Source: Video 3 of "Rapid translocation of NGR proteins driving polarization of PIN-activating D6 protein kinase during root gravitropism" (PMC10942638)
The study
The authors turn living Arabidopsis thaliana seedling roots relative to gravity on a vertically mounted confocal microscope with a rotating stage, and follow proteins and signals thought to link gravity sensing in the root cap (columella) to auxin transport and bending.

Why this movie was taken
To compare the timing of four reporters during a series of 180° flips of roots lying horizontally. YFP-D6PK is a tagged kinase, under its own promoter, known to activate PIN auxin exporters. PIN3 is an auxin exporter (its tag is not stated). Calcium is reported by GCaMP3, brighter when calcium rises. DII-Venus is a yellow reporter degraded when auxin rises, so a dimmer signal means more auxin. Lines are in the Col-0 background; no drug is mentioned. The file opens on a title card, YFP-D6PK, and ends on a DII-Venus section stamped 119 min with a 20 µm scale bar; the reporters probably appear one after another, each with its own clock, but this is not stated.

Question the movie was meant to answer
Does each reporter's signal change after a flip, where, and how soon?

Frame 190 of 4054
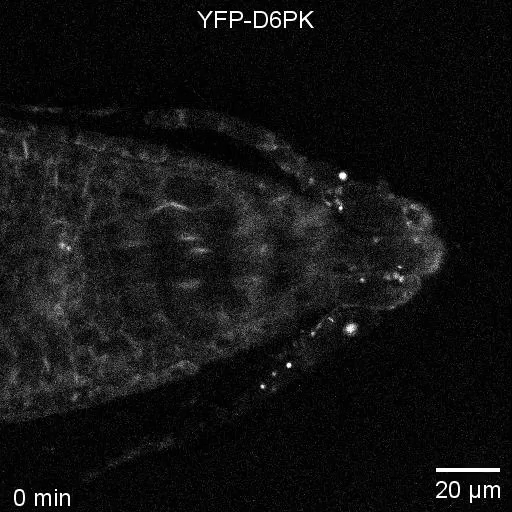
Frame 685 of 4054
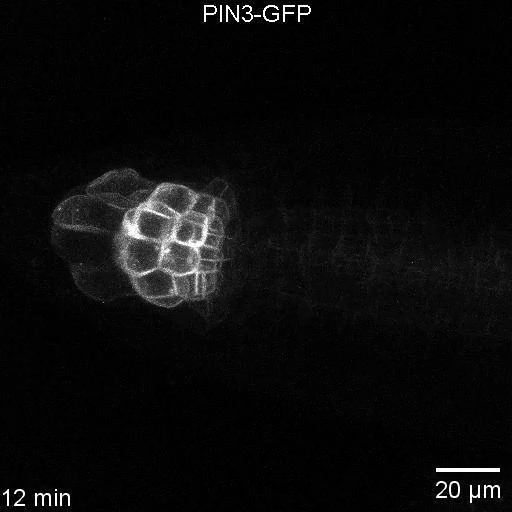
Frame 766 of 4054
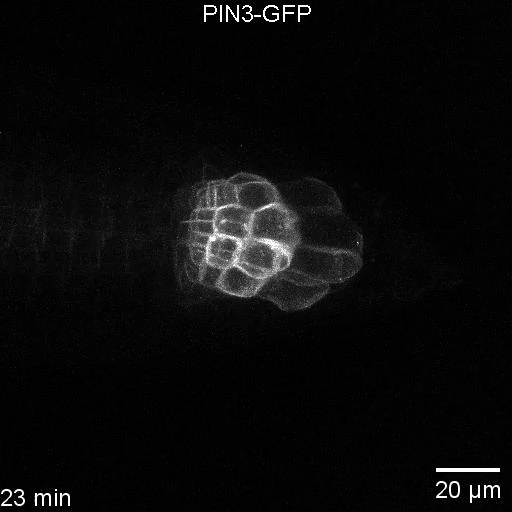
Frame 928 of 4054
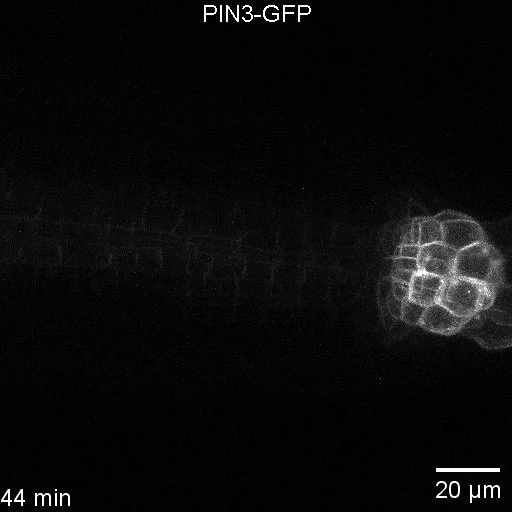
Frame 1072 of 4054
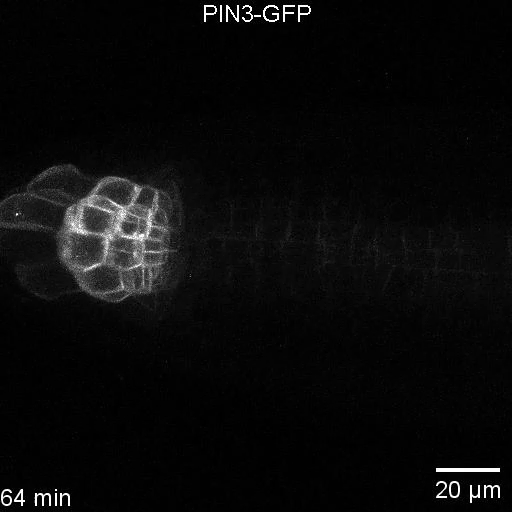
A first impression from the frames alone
The calcium asymmetry may reverse before new lower-side D6PK becomes visible. Seen: new D6PK streaks emerge about 7-8 min after a turn and strengthen to about 14 min. In another root the calcium bands have already swapped by roughly 3-8 min. Established: calcium on the lower flank is thought to follow auxin arrival, which needs PIN activity. Inference: if the order is real, visible D6PK build-up cannot start the first auxin redirection. Sub-visible D6PK, its loss from the upper side, or other kinases could act first. Different roots, uncertain turn times and a dim D6PK signal could also produce this order.

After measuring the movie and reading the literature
Calcium lead over D6PK seen, but not proven
After a flip, the calcium balance in one root starts shifting before 8 of 9 new D6PK bands become visible in another root, but this cannot show which comes first because the two were never imaged together and their starch grains probably settled at different speeds.

First, the missing test: nobody in this movie imaged calcium, D6PK and statoliths in one root, so the order cannot be settled. I have one root per reporter, three turns each.

Seen in the calcium root: after a flip the lower/upper balance starts to shift at 1.4-3.2 min (6 of 6 fits), and the lower flank brightens at 2.6-4.0 min (5 of 6). The sides swap in 2 of 3 turns; the third shows no sustained swap. With the auxin transport blocker NPA the ratio steps at the flip and drifts, without the delayed swap. The reference channel is absent from the movie, so early shifts may be partly geometric.

Seen in the D6PK root: nine new lower bands start at 2.6-7.2 min, earlier than the claimed 7-8 min for most. The brightest begins at 2.6 min and is plain by 3.7 min. Even so, 8 of 9 start after the latest calcium-ratio onset and 6 of 9 after the latest lower-flank onset. A tenth, unfitted band is later still. These counts favour the first reader's order in raw minutes. In Video 2, one new band starts at 3.4 min, one at 6.6 min, one shows no clear rise.

The reason to withhold the conclusion is in the paper. Its calcium roots have statoliths landing at about 2.5-3.5 min, its mCherry-D6PK roots at 4-5 min. Counted from landing, D6PK rises at the start of contact and lower-side calcium during or just after it. Whether the Video 3 roots settled at those times is untested. Realignment also does not remove the early fall in upper-flank calcium, which the paper itself reports as immediate. I give undecided or near-simultaneous onset 50%, a true calcium lead over visible lower D6PK 40%, detection limits 10%.

A narrower point remains. Old D6PK bands are half gone before the first new band of their turn in 4 of 6 cases, and both measured old bands in Video 2 fade from the start. The brightest old bands of turns 2 and 3 fade late, against a simple removal-first rule. A causal tie to calcium is untested.

Nearest papers: the source plots both time courses (Figs 1E, 4D) without discussing this order, and an earlier study already argued D6PK is not crucial for root bending (PMC6035267). Verdict: observation partly confirmed, interpretation undecided, little new.

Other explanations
1) Calcium truly starts before visible lower D6PK in the same root (about 40%). For: 8 of 9 bands, all 6 ratio fits. Against: one root each, turn-time error of 1-2 min, bands picked by eye. Two non-exclusive causes: (a) D6PK leaves the old side first: 4 of 6 old bands in Video 3 and 2 of 2 in Video 2 fade early, while upper calcium falls; 2 of 6 (the brightest) fade late; no causal test. (b) Other kinases or unseen D6PK act first: d6pk mutants bend nearly normally while PID/WAG matters; no minute-scale test.
2) Detection artefact accounts for the lag (about 10%): bands are dim (noise 2-4 grey levels) and calcium is averaged over wide flanks. Against: the brightest band stays at 0-4 for 2.8 min, then jumps to 17. No matched-sensitivity simulation was run.
3) Display or geometry artefact in the early calcium ratio: brightness jumps at turns, the 405 nm reference is absent, and NPA roots also step and drift. This could shorten the apparent ratio onset; it does not explain the later lower-flank rise in 5 of 6 fits.

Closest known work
Nearest: PMC10942638 (source, opened), which plots both time courses. What is left: only the side-by-side count (8 of 9 bands later than the calcium-ratio onset) and that old bands often fade first; neither tests order in one root. PMC6035267 (opened): d6pk mutants and overexpressors show no significant gravitropism difference after 12 h; already argues D6PK is not crucial; no minute-scale timing. PMC10414970 (opened by passages): surface pH asymmetry within 5 min of gravistimulation, absent in aux1; no D6PK. Seen only as search results: PMC10881395 (D6PK moves rapidly on and off the membrane), PMC4091124 (D6PK and PID/WAG activate PINs), PMC11938129 (gravacin inhibits D6PK).

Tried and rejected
NPA segmentation failed first (raised black level), redone with background subtraction; no onset fit was made for NPA. First bootstrap run returned no output, replaced. Bands were picked by eye after viewing; an automatic band search, a measured bleaching curve and a matched-sensitivity simulation were not run. Bleaching as the sole cause of old-band loss is judged unlikely because new bands brighten in the same frames and ngr1/2/3 bands stay. Left out of onset fits: turn-2 band 248 (10.8 min) and bands that fade and brighten on the same membrane. My earlier wording that onset ranges simply overlap was narrowed: 8 of 9 bands are later than the ratio onset.

